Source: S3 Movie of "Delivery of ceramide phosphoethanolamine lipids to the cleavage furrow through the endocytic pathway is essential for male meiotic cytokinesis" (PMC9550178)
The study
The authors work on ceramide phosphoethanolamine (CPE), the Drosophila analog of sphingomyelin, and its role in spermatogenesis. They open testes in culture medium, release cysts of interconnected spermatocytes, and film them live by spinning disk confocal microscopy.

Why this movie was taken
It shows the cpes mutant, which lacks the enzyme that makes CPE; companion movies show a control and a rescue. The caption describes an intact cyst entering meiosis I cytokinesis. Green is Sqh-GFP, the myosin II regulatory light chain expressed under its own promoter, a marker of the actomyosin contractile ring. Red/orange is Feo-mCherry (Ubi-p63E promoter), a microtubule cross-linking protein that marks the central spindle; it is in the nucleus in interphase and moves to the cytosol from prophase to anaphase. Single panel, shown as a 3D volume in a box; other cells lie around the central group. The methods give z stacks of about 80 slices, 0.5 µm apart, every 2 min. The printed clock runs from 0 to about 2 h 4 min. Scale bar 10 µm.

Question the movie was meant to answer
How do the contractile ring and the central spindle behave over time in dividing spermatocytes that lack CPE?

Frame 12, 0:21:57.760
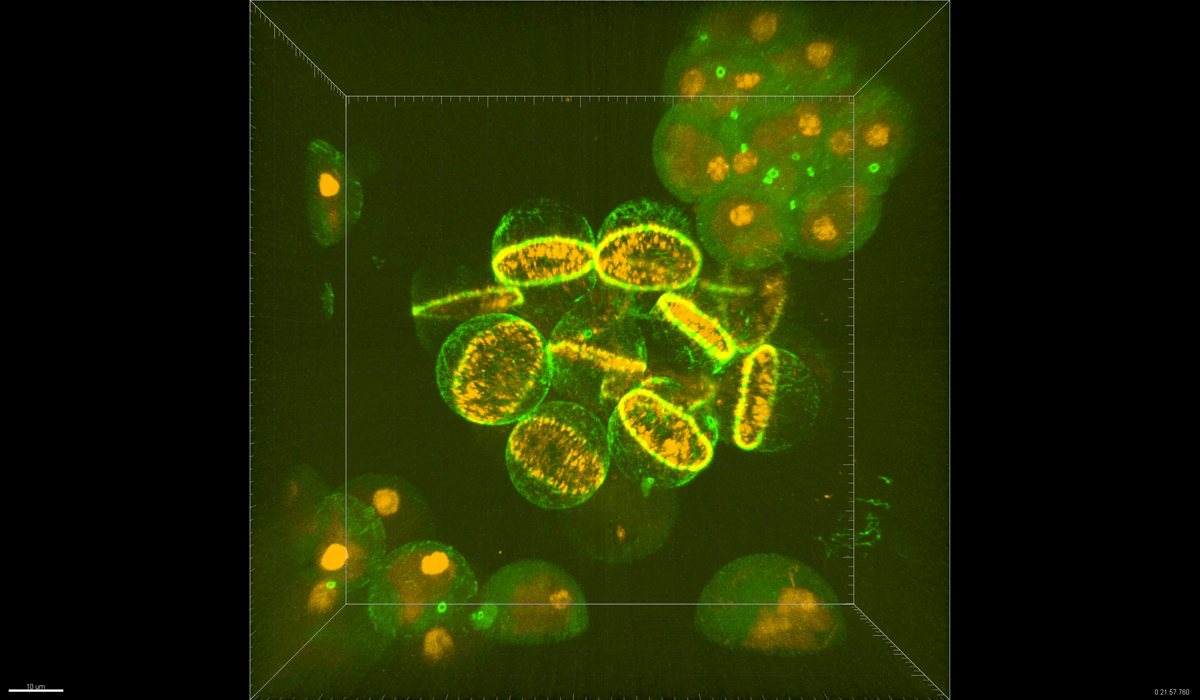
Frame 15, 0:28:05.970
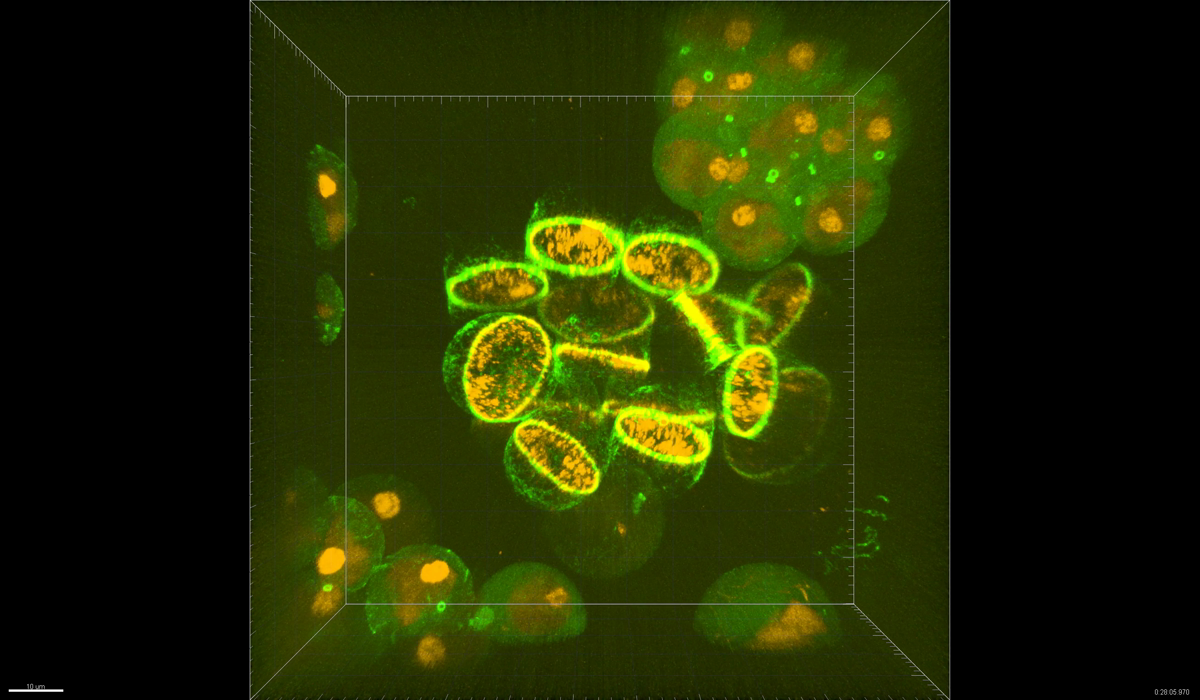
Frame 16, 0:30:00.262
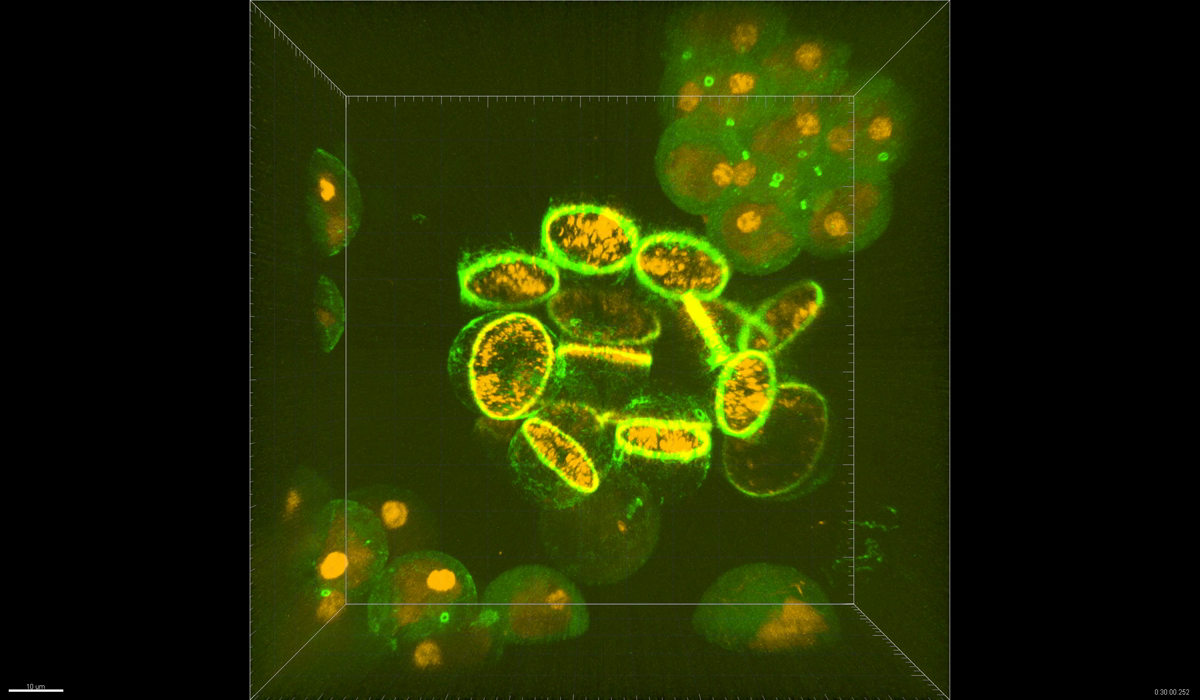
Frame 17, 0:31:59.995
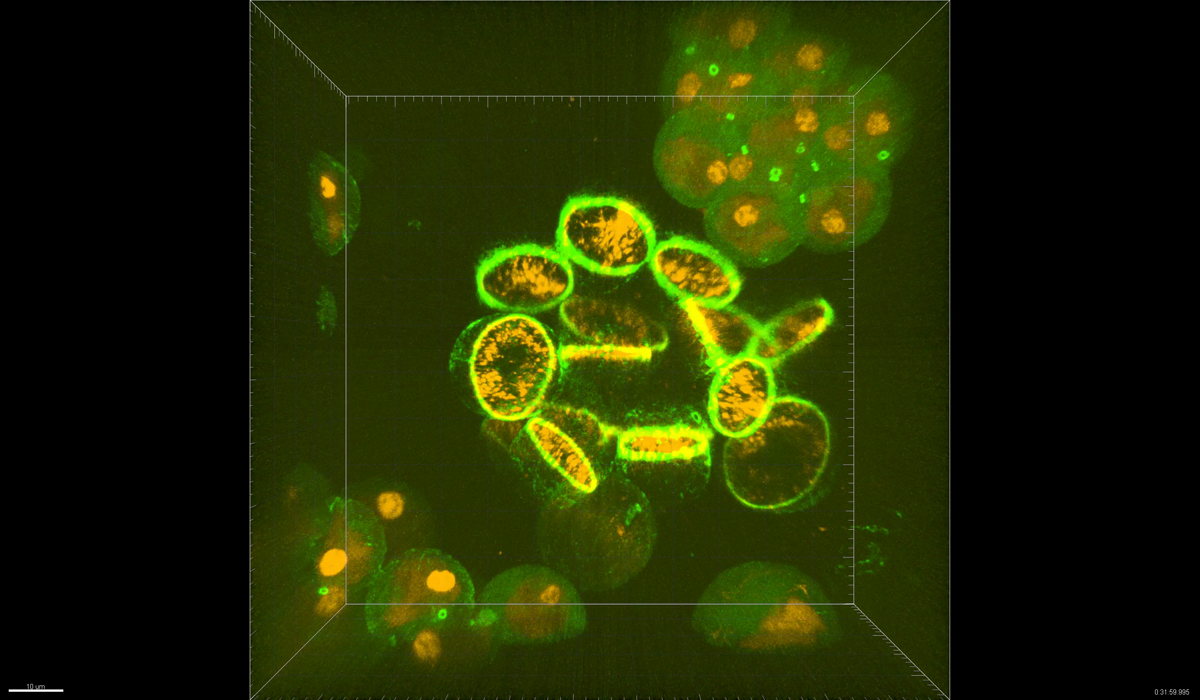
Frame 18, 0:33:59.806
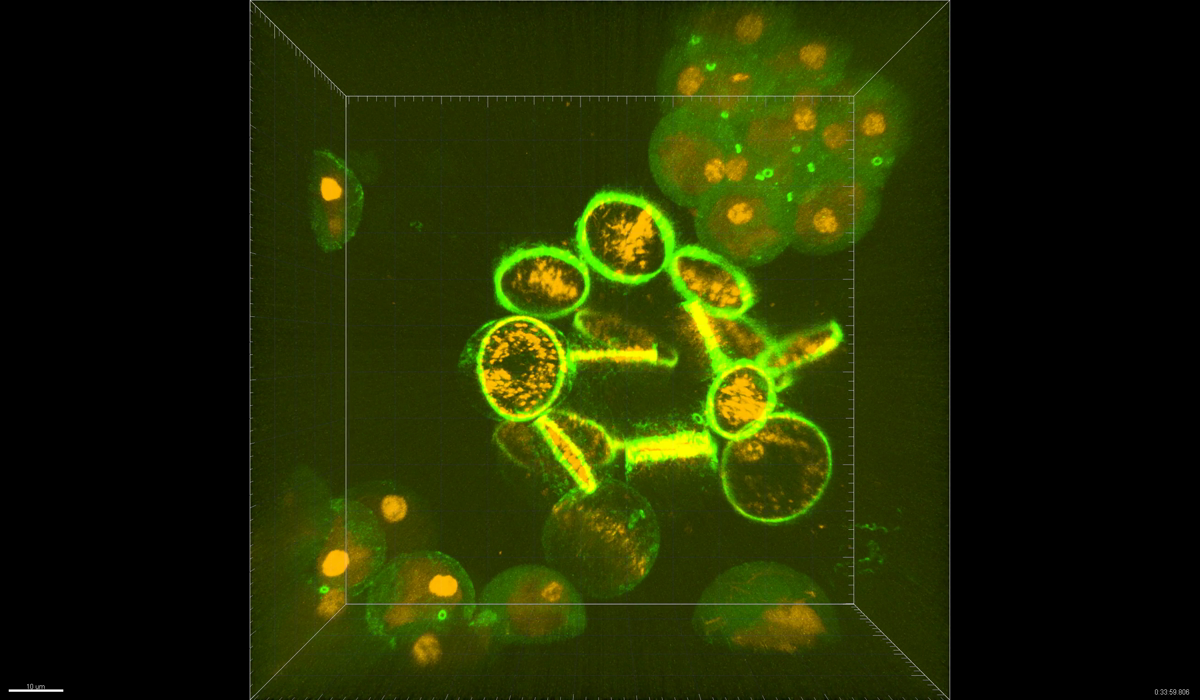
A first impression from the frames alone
Rings of neighbouring sisters meet near cell contacts and form a linked chain. Seen: the two upper cells' equatorial bands already meet at their shared contact at frame 8. By frames 15-20 most ring ends abut neighbouring rings, making a nearly closed polygon around the cyst while the cells turn. Sqh-positive contact structures, probably inherited ring canals, sit at similar contacts earlier. Inference: division planes may be oriented through old intercellular bridges, or rings may be drawn toward shared junctions. Tension in one ring could then load its neighbours, so ring failure would be a cyst-level mechanical problem as well as a single-cell one. The notes treat each ring separately. The arrangement may be normal, and some contacts may be projection overlap.

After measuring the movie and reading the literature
Stalled division rings come to touch neighbouring rings
In one cyst of fly sperm-precursor cells lacking a membrane lipid, the division rings formed at angles no different from chance, but about 12–16 minutes later 5 of 14 neighbouring ring pairs appeared to touch in projection, mainly because the stalled rings stayed wide, whereas normal rings shrink out of reach.

What cannot be settled comes first. These are rendered projections without z data, canal marker or laser cut, so true contact, the role of old bridges and force between rings are untested. The one direct test of the reader's orientation idea came out against it.

A male fly cyst holds 16 spermatocytes joined by ring canals. The reader saw that in the cpes mutant neighbouring contractile rings meet near cell contacts and form a chain. A partial chain is visible. The upper two bands meet at frame 8 at a contact with a bright Sqh spot, and by frames 15-21 many rim rings abut in projection.

Division planes were not aimed at contacts. At ring formation only 1 of 12 mutant pairs, and 1 of 24 control pairs, had both rings near the contact, below the random expectation. The upper pair is one case, not a rule.

The touching builds up later. Against a null that keeps ring centres, sizes and tilts, touching pairs in the mutant were at chance in frames 11-14, then 4 of 14 at frame 17 and 5 of 14 at frame 19, with 1.3 and 1.6 expected. Frame 19 is fairly robust to cut-off; frame 17 is not. In S21, a second mutant cyst, the count went from 2 of 14 to 5 of 19, the latter at p=0.041, too weak to stand alone. Control rings leaned above chance at their widest (4 of 24, p=0.086) and never touched after constricting (0 of 18-21). Rescue rings also become small and separate, but were only viewed.

The main cause is probably ordinary: mutant rings do not constrict, as the authors report, so they stay within reach while cells shift. Passive tethering by old bridges is possible. Spotted contacts have smaller gaps than chance, but by count the difference, 5 of 7 against 2 of 9, is not significant, the spots were picked by eye, and two spotted contacts never link. Control canals were no nearer rings than chance.

The source text passages, Fig 4 and the reviewer replies that I searched treat each ring separately. The nearest other work concerns fusome-oriented mitoses, and the fusome regresses in spermatocytes. I found no report of linked meiotic rings.

What is left as new is a late touching of stalled rings, counted in one cyst and weakly echoed in another. Raw stacks with a canal marker, more cysts and laser cutting would decide whether it is more than geometry.

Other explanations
A. Division planes pre-oriented through old bridges. For: pair A-B only (5 and 2 degrees off contact). Against: 1 of 12 pairs at formation, below expectation; control 1 of 24 (2.83 expected). About 5%.
B. Projection overlap. For: rendered volume without z data; deep rings do overlap others. Against: A-B and several rim cells are tangent and alike in size and brightness, and the count changes with time against the null. As the full explanation about 20%.
C. Packing geometry alone: wide rings in touching cells must sometimes meet. For: sufficient at frames 11-14, S21 frame 9 and control frame 19. Against: S3 frames 17-19 exceed the null. About 35%, allowing for annotation bias and multiple tests.
D. Active pull of one ring on its neighbour. For: touching rings stay together for several frames. Against: no perturbation and no measured neighbour response when a ring fails. About 8%.
E. Drift or rearrangement of cells in the cyst. Cells visibly shift; not separable from passive alignment.

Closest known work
Nearest opened: PMC9550178 (source; passages and Fig 4). Same movie and furrow failure; what is left as new is only the late ring-to-ring touching, counted in one cyst with a weak second.
PMC9949678 (opened, passages): the fusome orients cyst mitoses in females; male 8-cell cysts deviate. Same theme of old connections and division plane, but mitosis and no ring contact.
PMC3592921 (opened, passages): in male mitotic cysts one centrosome faces the fusome; the fusome regresses in growing spermatocytes, so it does not support fusome-set planes in meiosis I.
PMC8870657 (review, opened, passages): ring canals come from contractile rings and join the spermatocytes; no ring-ring contact in the passages read.
Search results only, not opened: PMC10709429 (C. elegans ring mechanosensation and cortical flow), PMC4631508, PMC11050551, PMC4029619 (spermatocyte cytokinesis failures). Six searches of open-access titles and abstracts found no report of linked meiotic rings.

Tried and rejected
1. Planes through contacts at formation: no enrichment in S3 or S2; S21's low mean (0.352, p=0.006 against isotropic) vanishes when its face-on tilt is kept (p=0.43).
2. Control canals near rings: looked so by eye but no closer than chance, so rejected. The per-canal tracks of a check swap or lose targets and are not used.
3. Annotation noise alone: jitter keeps the rise.
4. S18 and S6 as further tests: rings not clear enough.
5. Correction of my first draft: two spotted pairs, not one, fail to touch.

